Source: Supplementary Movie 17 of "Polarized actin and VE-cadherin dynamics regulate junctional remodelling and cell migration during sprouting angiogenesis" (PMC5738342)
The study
The authors examine how cell junctions, VE-cadherin and actin behave when endothelial cells migrate and form sprouts, using human umbilical vein endothelial cells (HUVEC) and rodent retinas. One interest is junction-associated intermittent lamellipodia (JAIL), transient actin-driven protrusions at cell junctions.

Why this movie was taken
To follow junctions in a 3D sprouting model. HUVEC on micro-carrier beads in fibrin gel grow out as tube-forming sprouts. Cells express EGFP-p20 (green), a tagged subunit of the ARP2/3 complex, which builds branched actin; not every cell expresses it. Spinning disc confocal; one z-plane close to the tube wall is shown. Left: control. Right: after the ARP2/3 inhibitor CK666 (same cells, according to the matching figure). Bottom left: side projection; the yellow horizontal line marks the plane shown. Red dotted lines are added annotations, not labelled. Each panel has its own clock (hh:mm), from 00:00 to 02:33 (left) and 02:45 (right) in the last frame. Scale bars 30 µm.

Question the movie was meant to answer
Where and how does the EGFP-p20 signal change over time in sprouting cells, and does it differ after CK666?

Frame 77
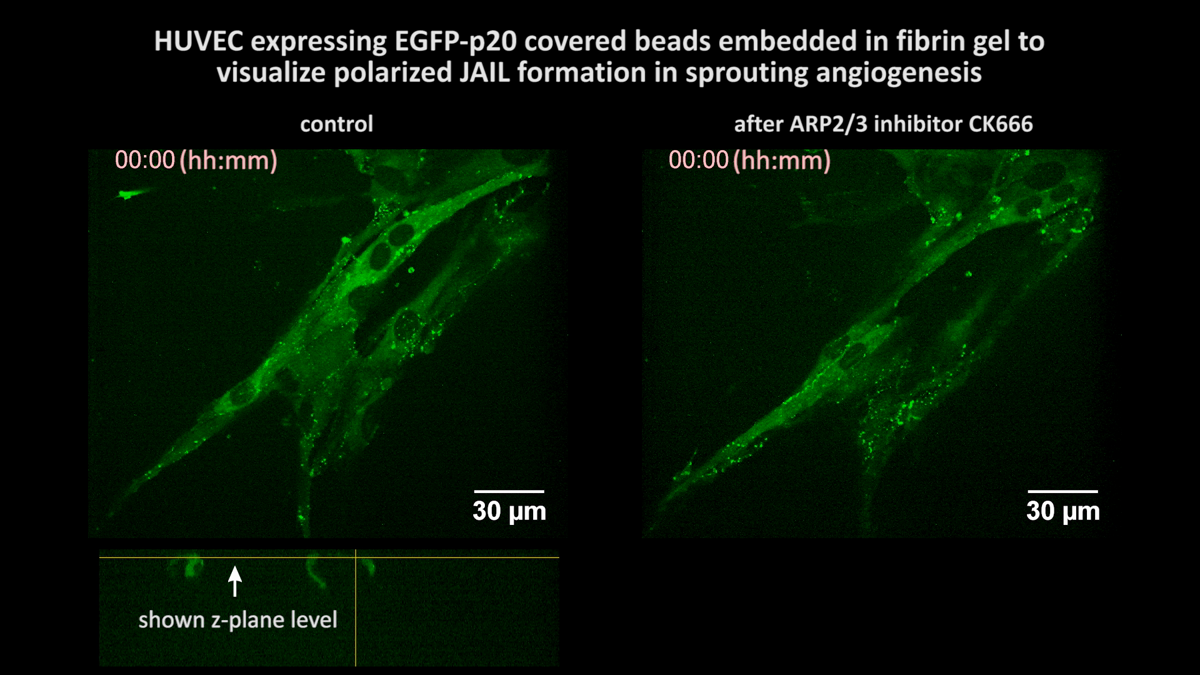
Endothelial cells have left their bead and are invading fibrin as a multicellular sprout, stretched along its axis, with tapering processes reaching into the gel at the far end. VE-cadherin junctions hold such cells together while they move past one another. In HUVEC monolayers, ARP2/3 nucleates branched actin where junctional VE-cadherin thins, pushing out a JAIL that overlaps the neighbour; new VE-cadherin adhesions form in the overlap, and the lamellipodium then subsides. The experiment asks whether sprouting cells do this too, and whether it is polarized and needs ARP2/3 activity.

EGFP-p20 reports where the complex is, not actin or VE-cadherin directly. In the control, much of it is a diffuse cytoplasmic pool that leaves the nuclei dark, with brighter puncta around one nucleus and along cell margins and processes. The puncta may be ARP2/3 on endosomes or small actin patches. Differences in brightness probably reflect uneven expression and the thickness of cell caught in this plane near the wall. No broad p20-rich lamellipodium stands out yet, though one frame cannot reveal intermittent activity.

The other sprout, at time zero of the CK666 series, is also extended, with conspicuous clustered puncta. It may show the cells before the drug has acted. CK666 holds ARP2/3 in an inactive state without removing it, so later p20 signal will not by itself mean branching; protrusion dynamics will be the test.

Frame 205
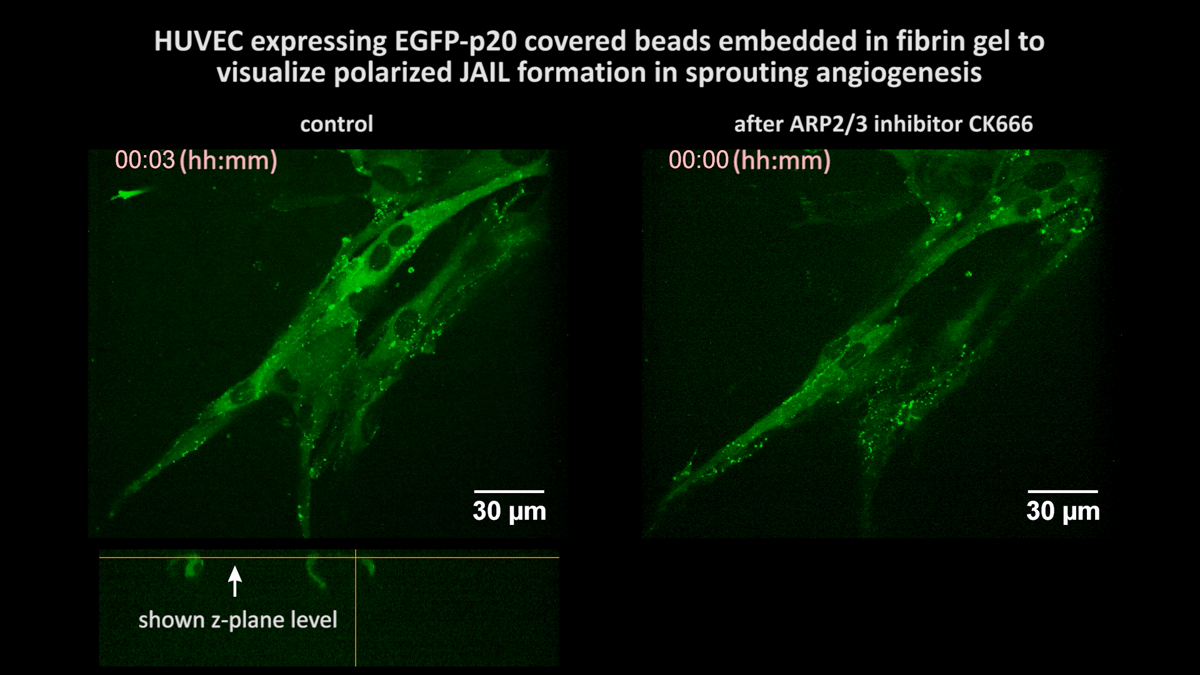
Over these three minutes the control sprout concentrates ARP2/3 at one cell edge without changing shape: nuclei, tapering processes and the gaps between cells stay put. Where the main strand borders the central gap, on the tipward side of the two closely paired nuclei, the cell margin now carries a brighter, slightly ragged row of p20 spots, and a few brighter foci lie in the strand just beside it. The cell on the far side of the gap keeps its puncta around and over the nucleus, only slightly fainter, so the change is local rather than a loss of puncta across the sprout.

The whole strand looks a little brighter, but the spots at this margin gain far more contrast than the cytoplasm does. Recruitment this quick fits short-lived actin patches at a ruffling edge or mobile endosomes, without separating them. The row might be an early site of branched actin assembly, but it has not spread into a sheet, so I would not call it a JAIL yet.

The CK666 clock is still at 00:00, so this interval says nothing about the inhibitor.

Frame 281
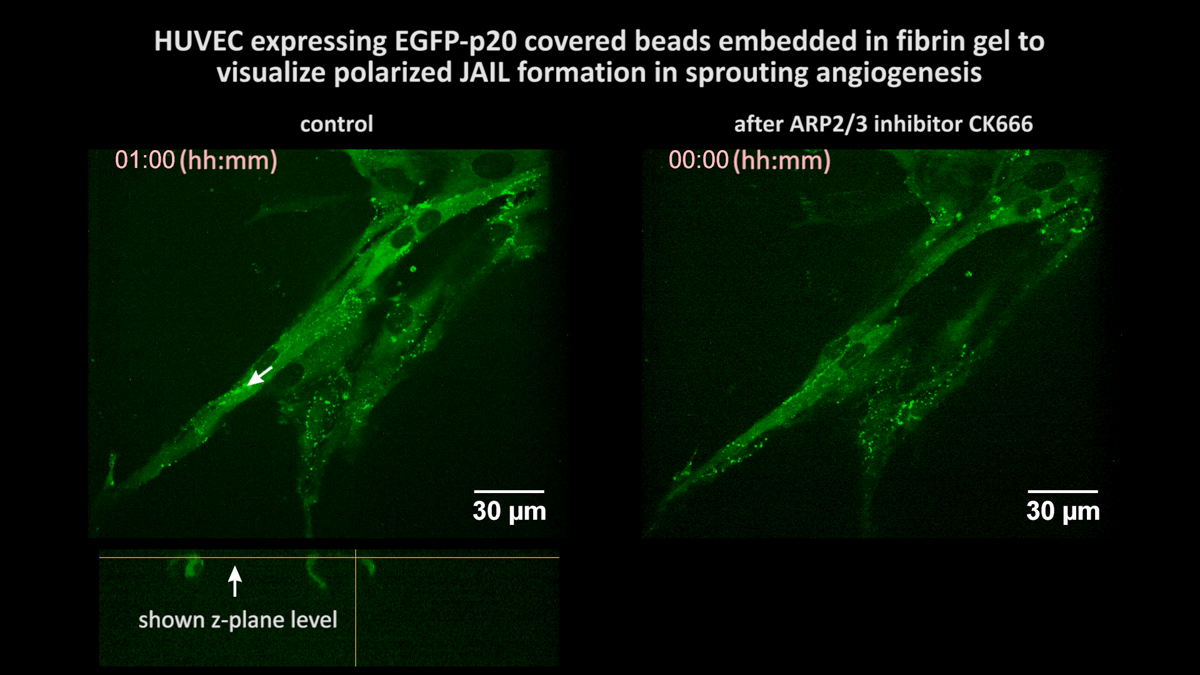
Endothelial cells in the control sprout begin to slide along its axis, with ARP2/3 gathered toward particular cell ends. The two closely paired nuclei wait until about 00:18, then travel together about 12 µm toward the bead, while the nucleus across the gap hardly moves. This suggests sliding between cells rather than whole-sprout drift. From 00:15, a marked p20-rich area beside the pair shifts beadward alongside them.

A second p20-rich patch gathers at the base of the distal process from about 00:20. At first it draws back toward the bead, and the nucleus beside it is hidden and apparently re-emerges 15–20 µm nearer the bead. From 00:48 a speckled p20 edge spreads out ahead of this patch toward the tip, where the added arrow points. A thin p20-rich tuft also grows near the distal tip from about 00:39.

These enrichments fit polarized branched-actin protrusion, probably JAIL where cells overlap, but without VE-cadherin the junctions cannot be placed, and thicker cytoplasm could add brightness. The ragged row at the gap margin swelled into a bright clump at 00:12, then faded, so it was transient. Puncta also gather in the side branch, perhaps on endosomes. The CK666 clock has not started.

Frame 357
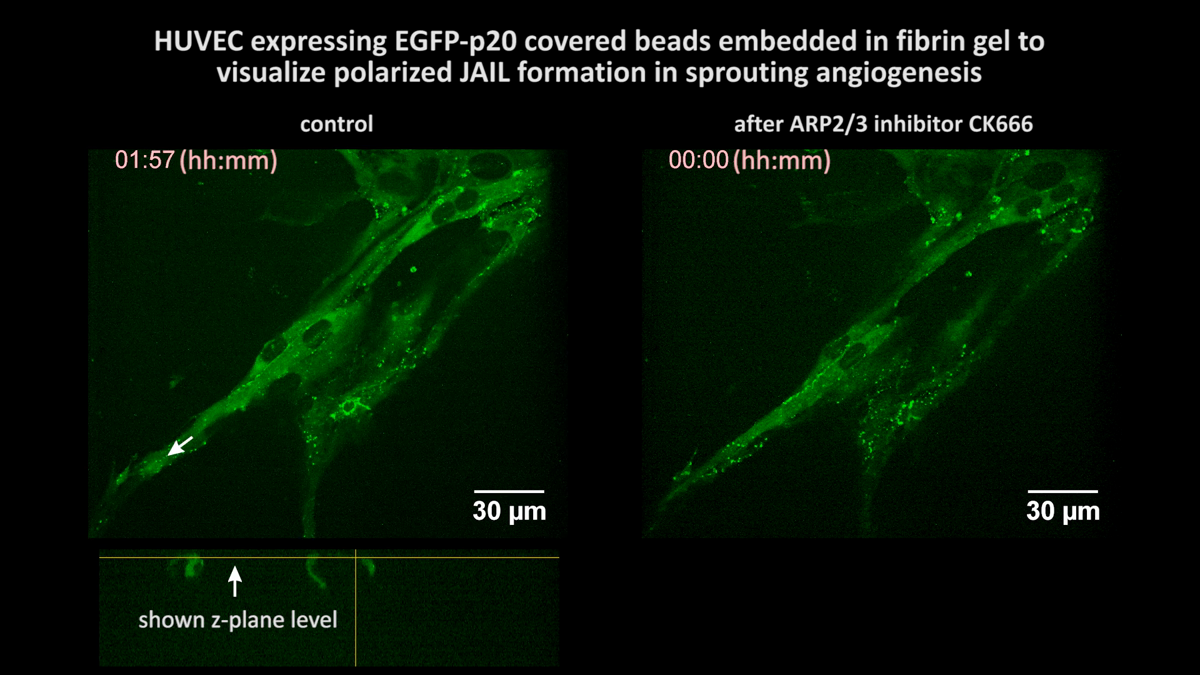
Neighbouring endothelial cells now clearly slide in opposite directions within one strand. A p20-speckled edge advances about 27 µm along the distal process toward the tip, close to 0.5 µm/min, while the nucleus at the base of that process moves only 2–3 µm. A fainter, existing process lies ahead of the edge, so this looks like a cell front running over its neighbour rather than the sprout pushing into new fibrin. That fits repeated polarized JAIL at a leading cell pole, though the overlapping junction is not labelled.

In the mid-strand, another nucleus emerges from a cluster of puncta and is clear by about 01:30; it then moves about 11 µm tipward by 01:57, so it may belong to the cell whose front is advancing. Meanwhile the paired nuclei go another 20 µm or so beadward, at nearly 0.4 µm/min. Between these opposed nuclei the strand thins and a narrow gap opens.

At the side-branch fork, puncta line up from about 01:25 into a bright, branched cluster, with a ring by 01:57, perhaps clustered endosomes or an actin-coated vesicle. The paused CK666 sprout has a similar cluster there, consistent with the same cells imaged later.

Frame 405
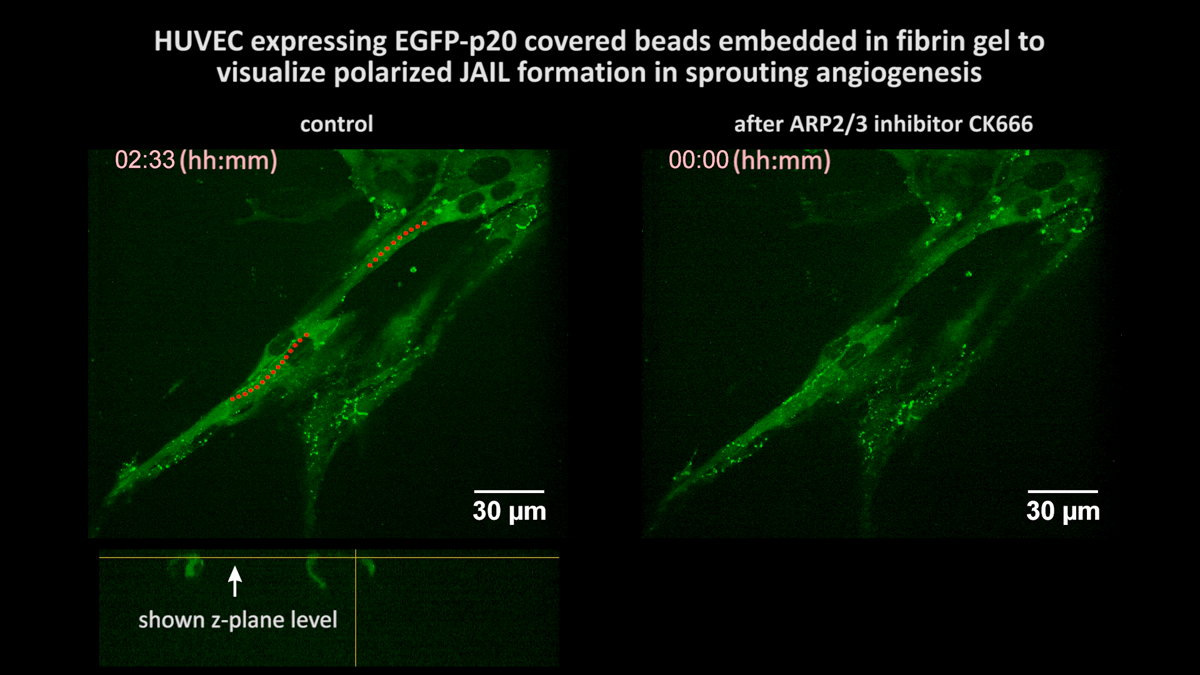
The control's opposed sliding continues while ARP2/3 stays concentrated toward cell ends. The p20-rich front gains about 10 µm more, reaches the far end of the distal process by about 02:12, meets the spiky tuft there, and then holds. The mid-strand nucleus moves another 9 µm or so tipward, and the paired nuclei about 11 µm beadward, with p20-rich cytoplasm just behind them.

As these cells part, the strand between them narrows and the gap beside it enlarges. The mid-strand cell is left with a bright wedge pointing back toward the bead, probably a trailing end that is being pulled out rather than a new lamellipodium, since its nucleus is moving the other way.

The dotted lines appear at about 02:03 and stay fixed, so they record no movement. They probably mark lateral cell borders, where no broad p20-rich sheet pushes sideways. In endothelial work from the same group, large JAIL form at the leading pole and only small ones at lateral borders, where junctions stay faint but linear (PMC7815704); this pattern fits, though unlabelled VE-cadherin leaves the borders inferred.

A dark oval emerges beside the distal end of the lower line, perhaps a nucleus entering the plane or a gap opening. At the fork, the ring loosens into a branched cluster. CK666 remains paused.

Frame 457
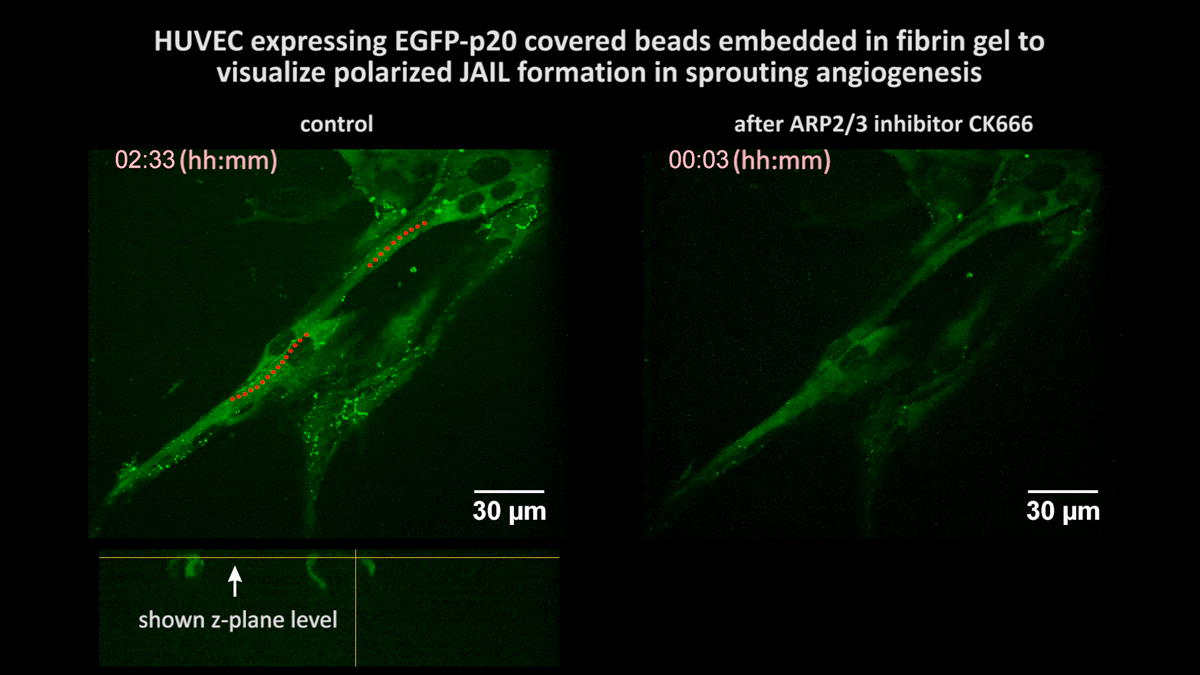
Between the first two CK666 time points p20 puncta become much scarcer, while the endothelial cells keep their shape. The loss is strongest at the side-branch fork and in the side branch, where only a small remnant of the fork cluster stays; along the distal process many spots remain but are fainter. The paired nuclei near the bead shift a micrometre or two farther, and the tapering processes hardly move.

One reading is that CK666 blocks new branching, so p20 returns to the cytoplasm as existing branched actin turns over. This step cannot show that by itself: the empty gel also darkens by half and diffuse p20 dims at the same moment, and the nuclei are cut slightly differently, so exposure, medium or focus probably changed between the two images. The 00:00 frame closely resembles the end of the control series, as expected if it precedes the drug's effect.

The uneven loss, heavy at the fork and mild along the distal process, leaves room for a real redistribution as well as a focal one. Sprout shape can outlast loss of branching because adhesions, linear actin and microtubules remain. Three minutes is too short to judge sliding or JAIL.

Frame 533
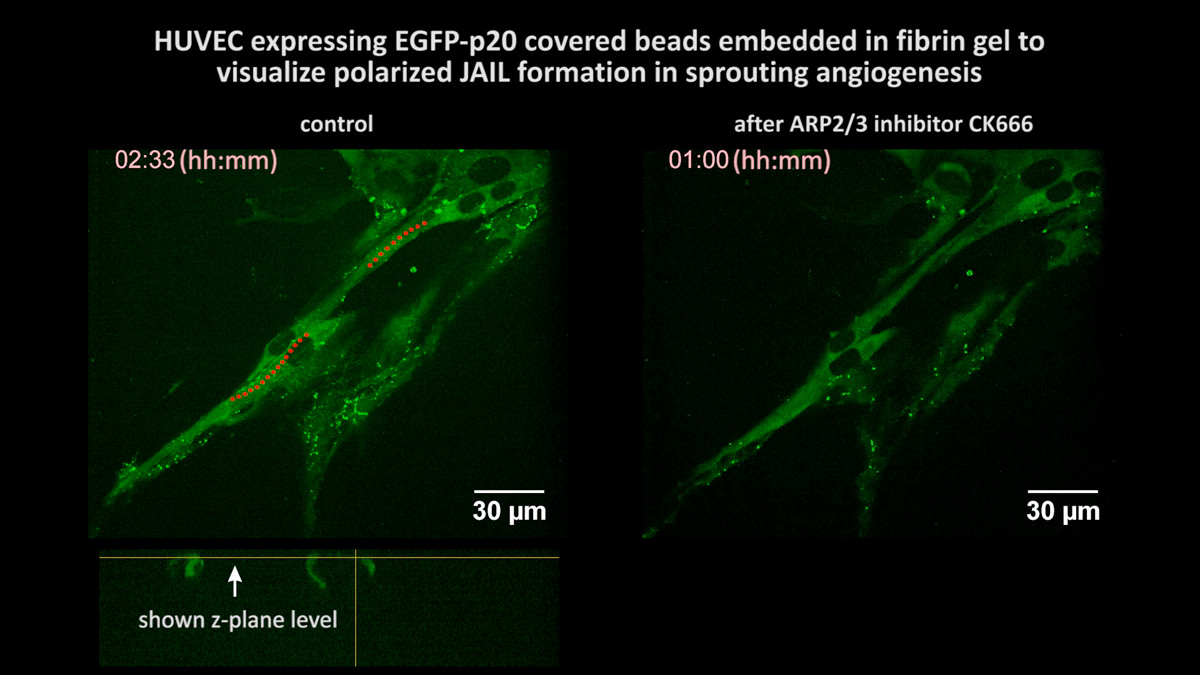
In the first hour with CK666, endothelial sliding runs down rather than stopping at once. The paired nuclei near the bead still move about 13 µm beadward by roughly 00:33, then nearly halt. At the distal end, p20-rich cytoplasm spreads out as a small lobe between about 00:06 and 00:24, while the spiky tuft beside it disappears by about 00:18. From 00:24 to 00:45 this end thins and draws back 10–20 µm, leaving a thread. Slow entry of the drug into fibrin, or incomplete inhibition, could explain the early movement; CK666 does not block branching by complexes containing ArpC1B (PMC11316031).

The mid-strand nucleus, which was moving tipward in the control, covers only about 2 µm. No p20-rich front runs along the strand, and the wedge beside that nucleus shortens by a few micrometres. Only small bumps and a short spike form on the strand margin. Across the gap, a thin bridge joining the neighbour to a cell near the bead parts by about 00:50. This fits polarized protrusion needing branched actin, although natural slowing could contribute.

Diffuse p20 recovers by 00:06, so the 00:03 dimming was mostly imaging. Puncta slowly return around the fork and side branch, though not along the distal process. Many may therefore be endosomes or aggregates holding inactive complex rather than sites of branching.

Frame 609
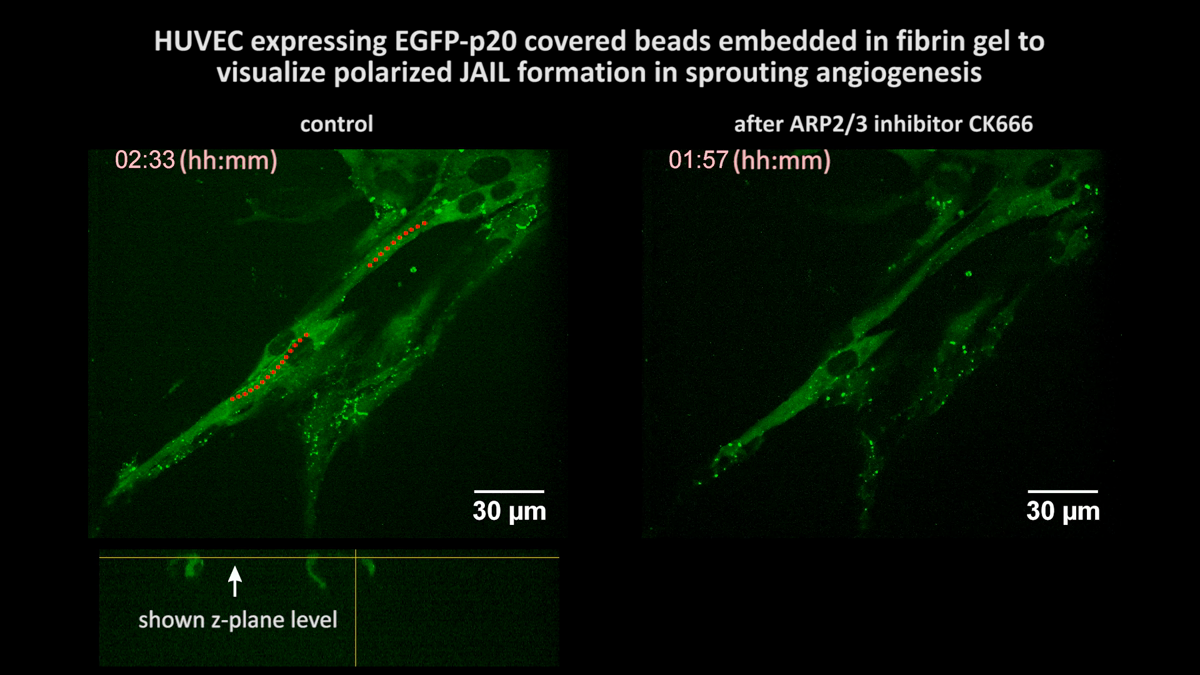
With ARP2/3 inhibition continuing, the endothelial cells keep their elongated form but make no productive forward movement. Nuclei near the bead shift only a micrometre or two, the mid-strand nucleus stays in place, and no p20-rich front runs along the strand. The wedge beside that nucleus keeps a narrow point without broadening into a lamellipodium. The second mid-strand nucleus fades from about 01:18, more likely leaving the plane than migrating away.

The thick part of the distal process holds its position, ending in a cluster of puncta, while the faint thread beyond it dims until it is barely visible by 01:57. That thread may be retracting as contractility outweighs protrusion, or dropping out of focus. Nearer the bead, the gap between the main strand and its puncta-lined neighbour keeps its width, so these cells are neither pulling apart nor closing over it.

Puncta become slightly more numerous and brighter below the mid-strand nucleus and in the neighbour across the gap while protrusion stays absent. This favours endosomes or p20 aggregates over active branching sites: in other cells, blocking branched actin makes the ARP2/3 activator WASH accumulate on endosomes (PMC3380866).

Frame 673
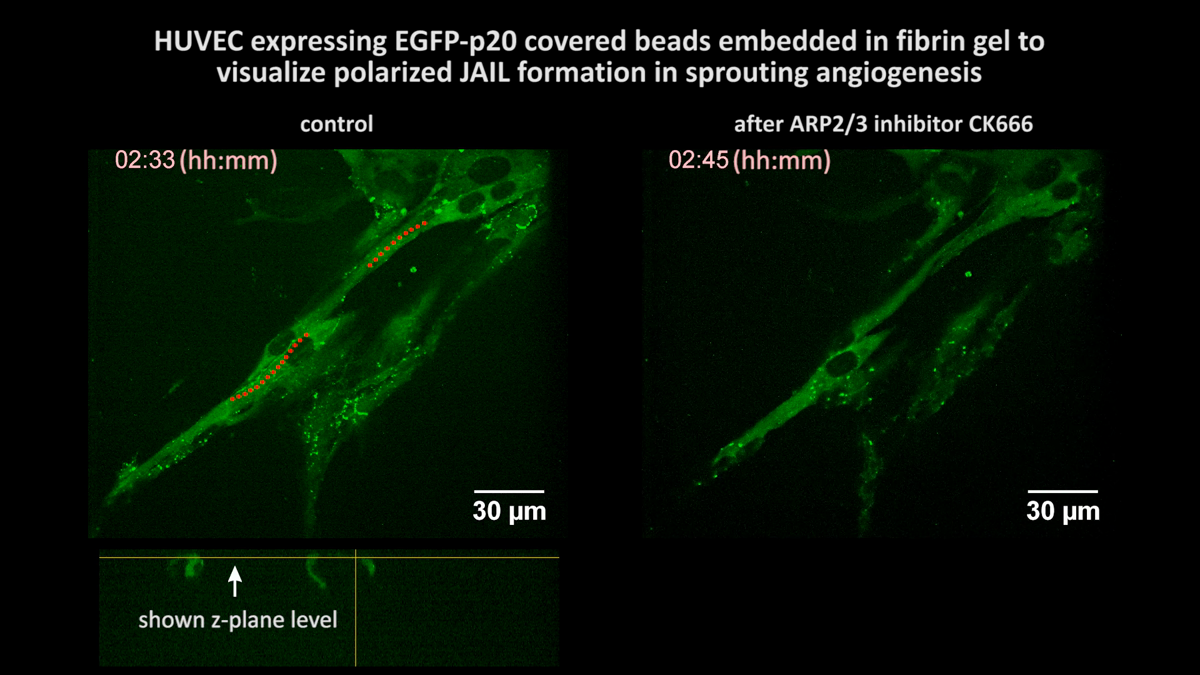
The endothelial cells are now nearly stationary under CK666: they hold their elongated form and neither advance nor visibly retract further. Over these 48 minutes the mid-strand nucleus stays in place, those near the bead shift only slightly, and the distal process keeps its end point. Adhesion and unbranched actin probably balance contractility here.

No p20-rich front forms. The wedge beside the mid-strand nucleus changes outline and shortens a little, so its edge is still deformable but gains no ground. In the control, a front advanced about 40 µm in under an hour and a half, and the mid-strand nucleus followed it tipward, so the contrast supports polarized protrusion needing ARP2/3 activity.

Coarse puncta persist below the mid-strand nucleus, but many dim in the side branch and in the neighbour across the gap, and less so along the distal process. Diffuse p20 in the main strand rises slightly, so bleaching alone is unlikely. Some puncta may be remodelling endosomes rather than stable aggregates, though a shift of the side branch out of focus could contribute. Imaging the same cells later, without a vehicle-treated sprout, leaves phototoxicity or natural slowing possible.

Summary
Endothelial cells in a sprout stay joined while sliding past one another, and ARP2/3-driven branched actin probably powers the leading overlaps. In the control, p20 was partly diffuse and partly punctate at 00:00. The paired nuclei began moving at about 00:18 and travelled roughly 45 µm beadward by 02:33. From 00:48 a p20-rich front ran the other way, covering about 40 µm along the distal process at close to 0.5 µm/min, and held at its end from about 02:12. A mid-strand nucleus moved about 20 µm tipward between 01:30 and 02:33, and the strand between it and the pair thinned.

In the CK666 series, puncta dropped between the first two time points, together with the background, so exposure, medium or focus changed too; those at the fork then partly returned. Movement ran down over about half an hour: the paired nuclei went another 13 µm beadward and a small p20 lobe spread at the distal end. The distal process then drew back roughly 20–30 µm in this plane, mostly between 00:24 and 00:45 with its faint end fading later. After that the sprout stayed elongated and nearly still to 02:45.

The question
The movie answers this partly. In the control, p20 gathers in broad, moving patches at cell ends along the sprout axis (front advancing from 00:48 to about 02:12), while lateral borders, probably marked by the dotted lines, form no broad sheets. After CK666, diffuse p20 and puncta remain, but no front travels along the strand after the early distal lobe, and the mid-strand nucleus moves only about 2 µm in 02:45. This supports polarized protrusions needing ARP2/3 activity. It does not prove they are JAIL, because VE-cadherin is unlabelled. One sprout, one plane and control-then-drug order also leave focus, natural slowing and phototoxicity open.

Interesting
Coarse puncta accumulate at the side-branch fork before CK666, including a ring at 01:57, and puncta partly return under the drug. They could be endosomes holding ARP2/3, or overexpression aggregates; blocking branched actin is known to make WASH accumulate on endosomes (PMC3380866). I am moderately sure they are not simply active branching sites. Endosome markers with F-actin, endogenous p20 tagging and drug washout would test this.

The paired nuclei keep moving for about half an hour into CK666. The drug may act slowly in fibrin, complexes containing ArpC1B may escape it (PMC11316031), or contractility and pulling by neighbours might carry cell bodies without new branching. Confidence in any one is low. Nuclear labels in full z-stacks, with CK689, CK869 and myosin inhibition, would help.

A spiky p20 tuft near the distal tip appears at control 00:39, persists to the end of the control, and disappears by about CK666 00:18, shortly before the process draws back. Branched actin may seed tip protrusions that anchor the process. Confidence is low, because a lobe was spreading at the same tip as the tuft vanished; F-actin and adhesion imaging with local ARP2/3 inhibition could test it.

